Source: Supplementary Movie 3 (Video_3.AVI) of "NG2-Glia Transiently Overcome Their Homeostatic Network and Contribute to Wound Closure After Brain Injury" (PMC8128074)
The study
The authors make a stab wound in the somatosensory cortex of adult mice and re-image the same NG2-glia (oligodendrocyte progenitors) through a cranial window by in vivo two-photon microscopy over several weeks, under anaesthesia, to describe how single cells behave after injury.

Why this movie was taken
It follows one cell as an example of individual behaviour. Mice are Sox10iCreERT2 x CAG-eGFP, given tamoxifen. Green is eGFP in oligodendrocyte-lineage cells, which include NG2-glia and mature oligodendrocytes. Red is Texas-Red dextran injected into the blood to label vessels, used as landmarks. A blue channel records second harmonic signal; the paper does not say what blue or cyan within cells, or yellow-orange spots, represent here. Single panel; each frame is a maximal projection 30 µm deep, field 91 x 99 µm. Time points are 4, 6, 8, 11, 21 and 28 days post-injury (dpi, printed), so intervals are unequal. The wound size and its position relative to this field are not stated.

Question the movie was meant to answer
What, if anything, happens to an individual labelled cell and its surroundings between 4 and 28 days after injury?

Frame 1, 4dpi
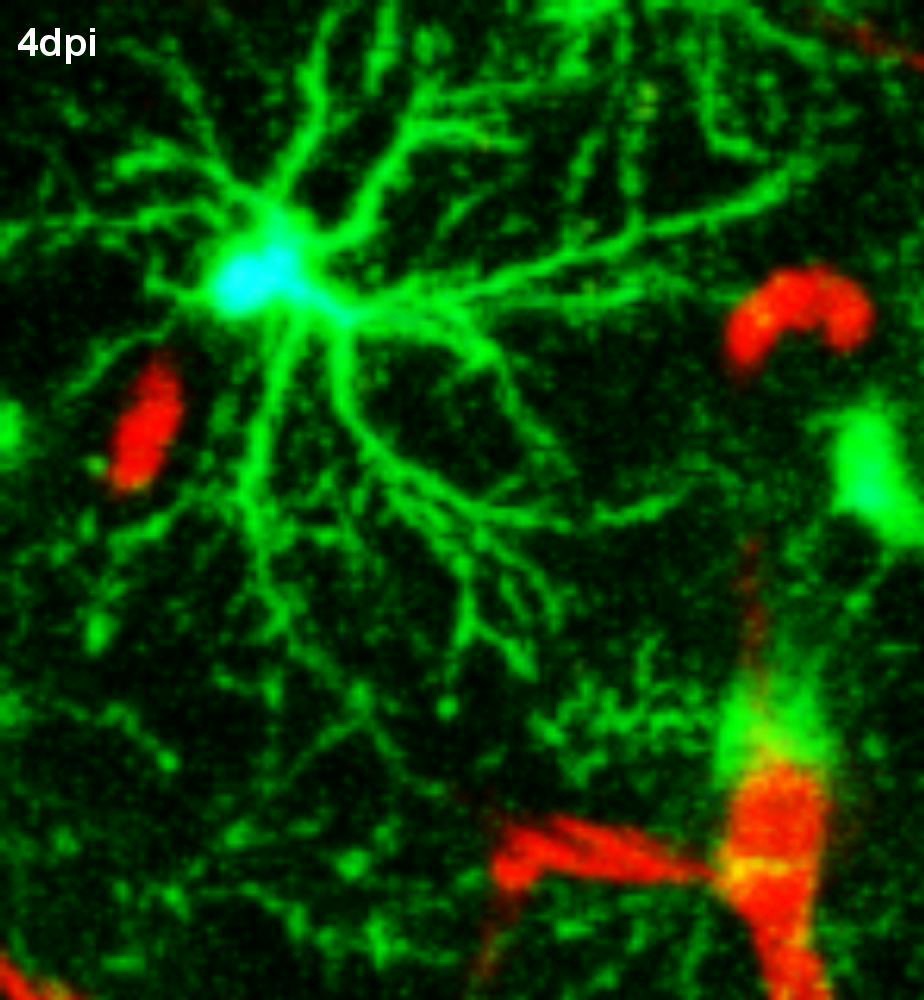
The large cell here is probably an NG2-glial cell, an oligodendrocyte progenitor. Cre driven by Sox10 has switched on eGFP permanently in the oligodendrocyte lineage, so the label marks descent, not current stage, and identity must be judged from shape. The stellate arbor, with many branches leaving a compact soma and no parallel, myelin-like segments, fits a progenitor better than a mature oligodendrocyte.

In uninjured adult cortex, NG2-glia receive synaptic input from neurons, survey the tissue with motile processes, keep territories by mutual repulsion, and occasionally divide or differentiate. Injury is known to make many of them enlarge, point processes toward the lesion, migrate or proliferate. Re-imaging one cell asks which of these it does, and whether it later settles.

At 4 dpi the cell is intact, with thick primary processes, some reaching about 50 µm. This robust form is compatible with a reactive, hypertrophic state, but there is no pre-injury image to compare, and the wound's direction is unknown. The extra signal in the soma is unexplained and may be spillover from intense eGFP. Two other labelled somata lie nearby, one against a vessel. Dextran stays within the vessel profiles, so no gross leak is evident here.

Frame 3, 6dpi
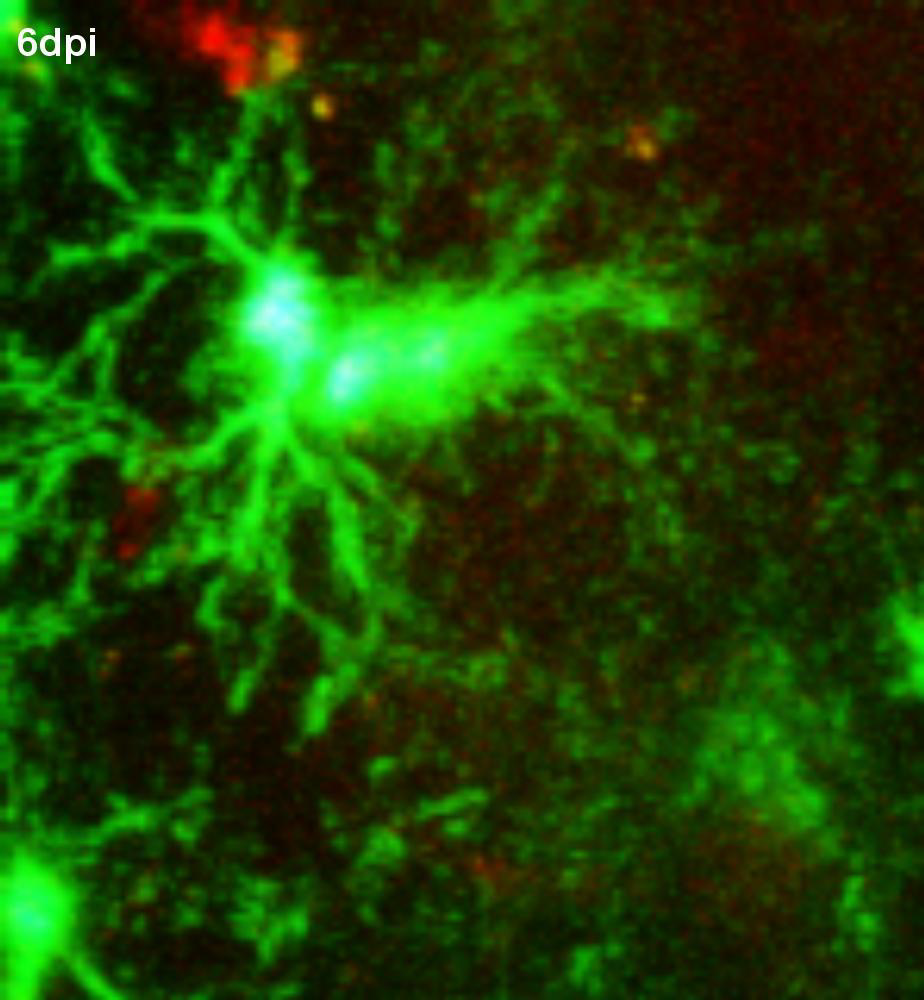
The progenitor has probably divided. Where one soma sat at 4 dpi, at least two now lie in contact: a compact one within about 3 µm of the parental position, and a broader, elongated one about 20 µm long centred some 14 µm away, which extends a thick process to the opposite side. The nearest labelled soma within view at 4 dpi was nearly 50 µm away, and the one above the branched vessel is still there as a blurred body, so an immigrant would have had to cover nearly 50 µm in two days or enter from outside the imaged volume. Mitosis itself was not captured, and the two bright patches in the elongated body could be overlapping cells. A review of other work places the peak of NG2-glial proliferation after traumatic brain injury at about 1–7 days (PMC13576928), so the timing fits.

The arbor has been remodelled and polarised. Most of the long processes that crossed the tissue now occupied by the elongated body are no longer recognisable, whereas the compact cell keeps branches on its other sides that reach about as far as before. It may therefore have inherited much of the parental arbor.

The small vessel and the branched vessel are faint but still in register with 4 dpi, within about 3 µm, which supports this being the same site. The arched vessel is not visible and a diffuse dextran-channel haze covers part of the field. Poor filling viewed at higher gain explains this most simply, since even the somata now show in that channel; brief leakage is not excluded. Some yellow-orange spots stand out, at least one at a site already faintly marked at 4 dpi.

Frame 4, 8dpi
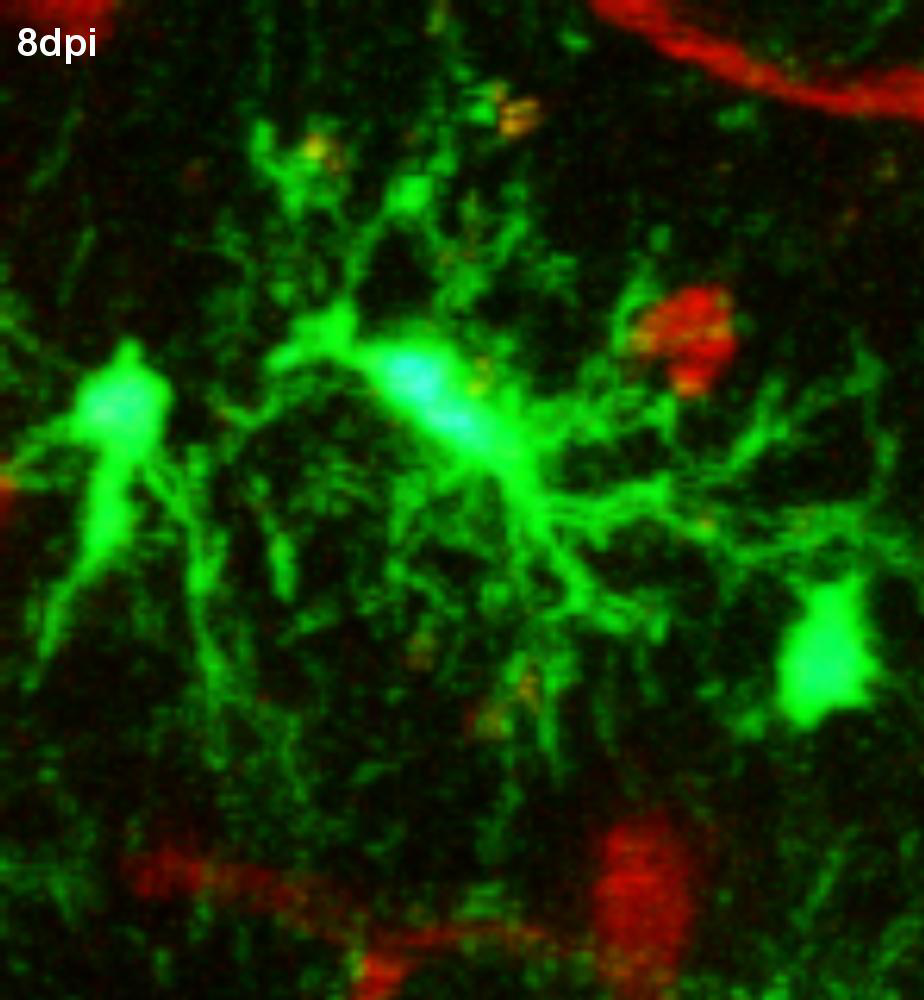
The paired progenitors have probably separated, and one of them did most of the moving. Relative to the vessels, the elongated cell is now a spindle about 20 µm long whose soma lies roughly 16 µm from where the elongated body lay at 6 dpi, about 8 µm per day. The smaller process-bearing cell beside the small vessel lies about 8 µm from the compact soma's 6 dpi position. Their somata have gone from about 11 to about 31 µm apart. In other work, NG2-glia space themselves by contact-dependent self-repulsion (summarised in PMC5903643), and daughters moving out of each other's territory would look like this, but nothing here reports repulsion directly.

The spindle has a thick process at each end, with most branches fanning from the end that points away from its probable sister. In other work, NG2-glia close to an injury can take on a bipolar, elongated migratory form (PMC13576928), so this shape and displacement together suggest migration. Its two bright patches could still be two overlapping cells. A third, compact cell with few processes lies within about 2 µm of a labelled body cut by the field edge at 6 dpi, so it is a neighbour rather than another daughter.

Dextran again fills well-defined vessels with little haze. The arched and branched vessels match those at 4 dpi within about 3 µm, so the gaps at 6 dpi were not lasting vessel loss.

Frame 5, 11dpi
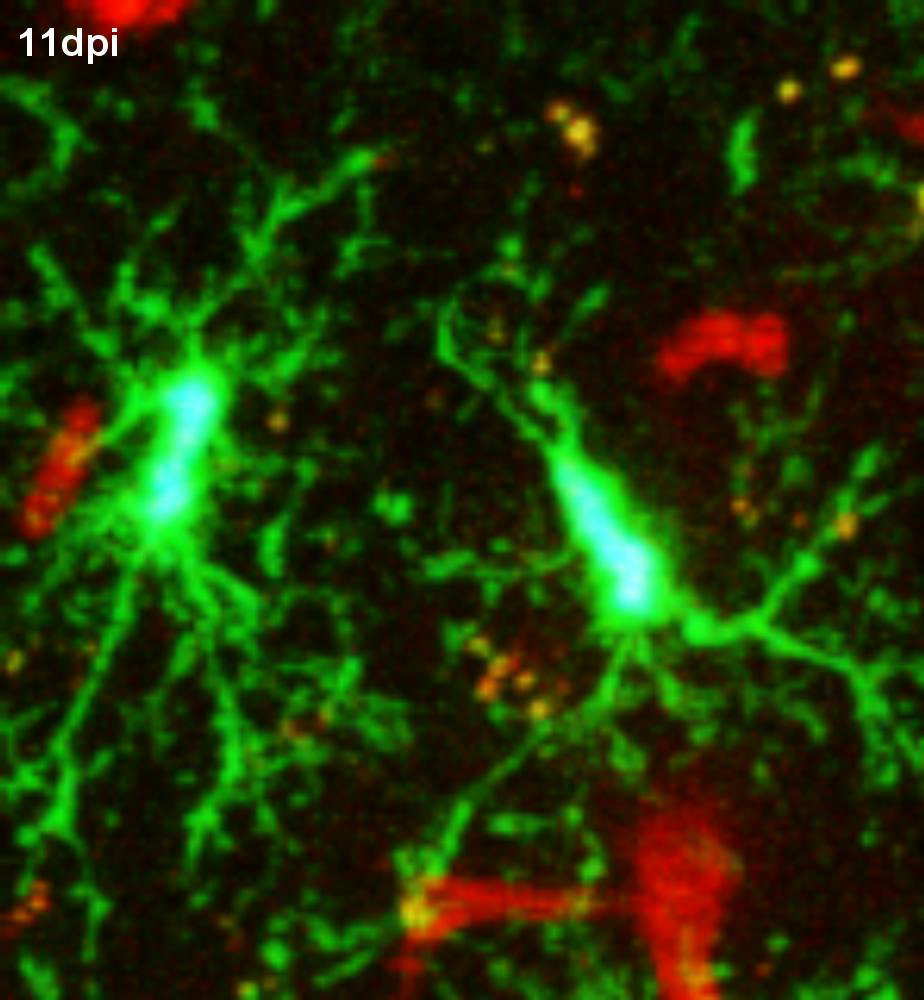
The spindle-shaped progenitor has probably migrated. Relative to the vessel landmarks, its soma lies about 20 µm further along its own long axis, toward the side where its branches fanned at 8 dpi, while thinner processes now trail behind. That fits a soma advancing into a leading arbor at an average of about 7 µm per day, roughly three times the mean of 2.3 µm per day quoted for NG2-glia in other in vivo work (PMC5903643). The neighbour shifted only about 5 µm and still has two long processes, so the somata now sit about 44 µm apart instead of 31. This supports continued spacing, probably by mutual repulsion, though attraction toward the wound cannot be excluded.

The neighbour's body already spanned about 18 µm at 8 dpi if its dimmer tail is counted. What has changed is that this tail end is now as bright as the soma, giving a two-lobed body about 20 µm long, and the arbor looks fuller. It may have divided, or the soma may be shifting along its own process, or a second cell may overlap it. The compact third cell is no longer visible: it may have left the imaged volume, died or moved. Because the large upper vessel and one arm of the branched vessel are also missing, a depth shift is plausible. Neither remaining cell shows myelin-like segments, so both still look like progenitors.

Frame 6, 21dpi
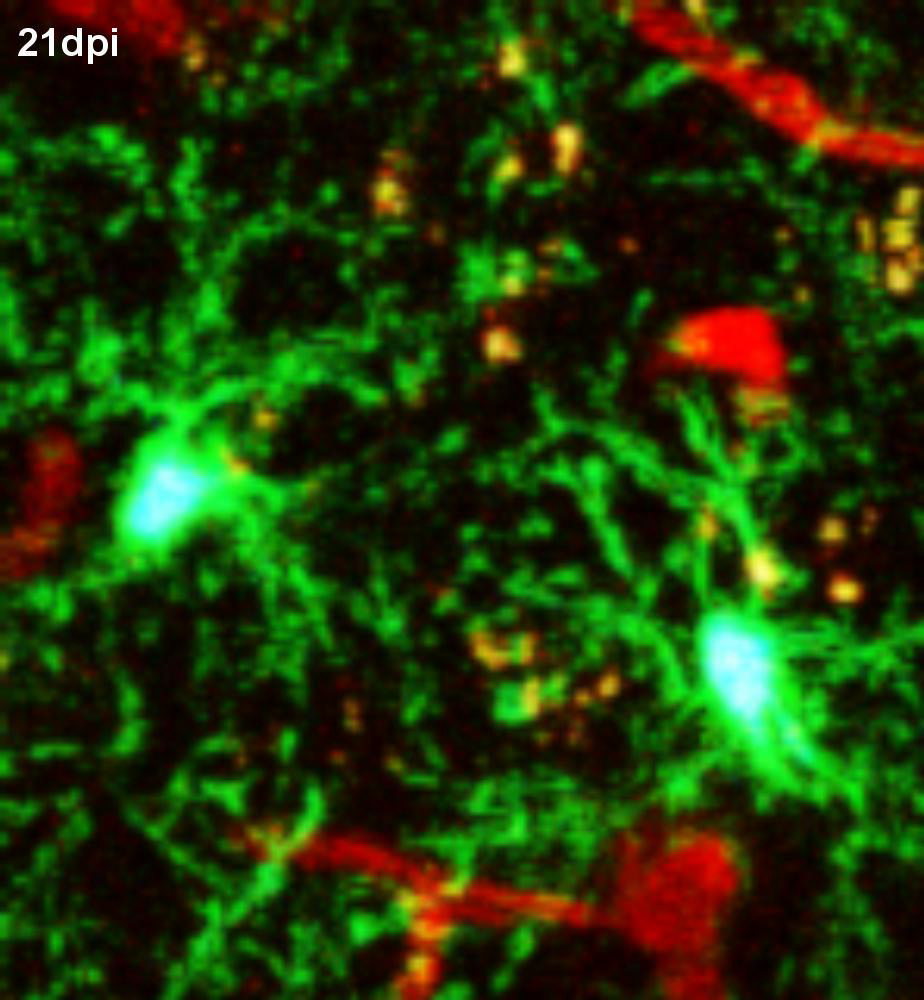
The migrating progenitor has probably moved on again and now appears to be settling. Against the persistent vessels, a soma lies about 18 µm further in the same direction, near where the leading process forked at 11 dpi. That supports a soma following its leading process, although it averaged only about 2 µm per day, against 7 before; it may have moved early and then stopped. Ten days without an image leave another reading open: this soma is also only about 12 µm from where the compact third cell sat at 8 dpi, so it could be that cell back in view. Its strong eGFP-associated signal and long processes resemble the spindle cell more than that dimmer, sparsely branched cell, so I favour the migrant. Its spindle form has given way to a broader, oval soma with finer processes on several sides, as if a polarised cell were rebuilding a territory.

The neighbour moved only about 4 µm and now has one compact soma about 12 µm long, so its suspected division at 11 dpi gains no support, though a daughter could have left or died. With somata now about 60 µm apart, continued spacing fits mutual repulsion. The bushier arbors suggest resumed surveillance or early premyelinating differentiation; I see no clear myelin segments. The prominent yellow-orange spots may be autofluorescent debris or lipofuscin; several lie where clusters were seen at 11 dpi, and any rise in number could come from sampling depth and gain.

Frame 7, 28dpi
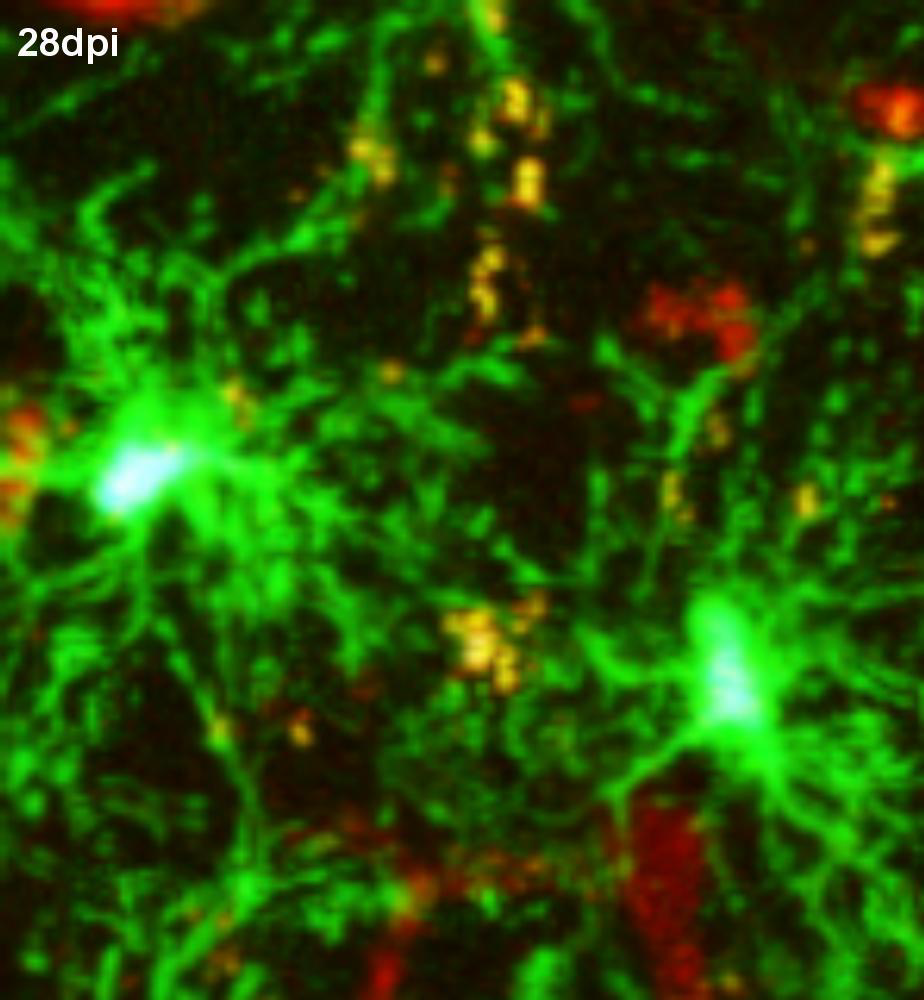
Both cells have stayed put and appear to be elaborating their arbors, as if the migratory phase is over and each is consolidating a territory. Relative to nearby vessels, neither soma moved more than about 3 µm in seven days, within registration error, and they remain about 60 µm apart. Movement therefore slowed from about 7 µm per day between 8 and 11 dpi to almost nothing, as expected if mutual repulsion eases once territories barely overlap.

The cell beside the small vessel now has a denser halo of fine branches, and the other fans many thin processes away from it. This bushiness could be a progenitor resuming surveillance or a premyelinating cell starting to differentiate; without clear myelin segments or a stage marker I cannot choose, and higher gain may exaggerate it.

Several yellow-orange clusters persist in roughly the same places, favouring long-lived autofluorescent deposits, perhaps lipofuscin. Dextran is patchier, probably from filling or depth, with no clear leak.

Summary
NG2-glia tile the cortex: each surveys a territory with motile processes, and in other work injury makes them enlarge, divide or move while contact repulsion restores spacing. Here a robust, branched eGFP cell, probably an NG2-glial cell, stood intact beside a small vessel at 4 dpi. By 6 dpi two or more somata touched at that site, so it had probably divided, and its arbor was remodelled, with most long processes on one side gone. By 8 dpi the pair lay about 31 µm apart, mainly because one cell, now a spindle, had moved about 16 µm. The spindle advanced about 20 µm along its leading arbor by 11 dpi. A soma probably belonging to it lay about 18 µm further on by 21 dpi, broader and multipolar. The other cell drifted slowly beside the small vessel. From 21 to 28 dpi both held position, about 60 µm apart, while their fine arbors looked denser. The small vessel and the branched vessel stay in register within about 3 µm at 4 and 6 dpi, although faint at 6, and recur later with the arched vessel, so the site is the same throughout.

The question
The movie answers it for the most part. The labelled cell most likely divided between 4 and 6 dpi; one probable daughter stayed near the site and the other migrated, then both settled and elaborated their arbors. The 4 and 6 dpi frames support division, because no other labelled soma in view lay within nearly 50 µm at 4 dpi. The 6 to 11 dpi frames support separation and migration, at about 7–8 µm per day, and 21 to 28 dpi show stability clearly. Mitosis was not caught, and a cell entering from outside the imaged volume could mimic a daughter. The two bright patches in some somata leave the cell count uncertain, and the ten-day gap after 11 dpi weakens the migrant's identity. The surroundings show no lasting vessel loss. Yellow-orange deposits become conspicuous, but a true increase is not established. Without a pre-injury image, wound direction or uninjured control, the movie cannot show that injury caused this behaviour, nor establish final cell stage.

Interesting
1. The probable sisters behave unequally: one ends about 17 µm from the parental soma after a slow drift, while the other travels about 55 µm between 6 and 21 dpi. This could reflect unequal fate, or merely free space on one side. Confidence is high for the movement to 11 dpi, moderate afterwards, and low for the cause. Hourly imaging through division, then staining for NG2, CC1 and BCAS1, would test it.

2. The mover settles within about 11–16 µm of the vessel-registered positions of three other labelled cells: two seen at 4 dpi, and a compact one seen at 8 dpi and at the field edge at 6 dpi. None is recognisable there at 11 dpi. It may fill a vacated territory, or be one of those cells misidentified. Confidence is low, since depth shifts can hide cells. Deeper stacks, multicolour clonal labels and single-cell ablation would distinguish these.

3. Yellow-orange clusters are faint and few at 4 dpi and prominent by 21–28 dpi, several recurring in place from 8 dpi. The 4 dpi image has much lower gain in the dextran channel, and in the study's other 4–11 dpi series such spots are abundant at 4 dpi and sparse at 11 dpi, so apparent abundance need not follow time after injury. They could be lipofuscin or debris held in neurons or phagocytes. Confidence is high for persistence, low for identity and for accumulation. Spectral imaging at fixed settings and post-hoc IBA1, CD68 and NeuN staining would help.

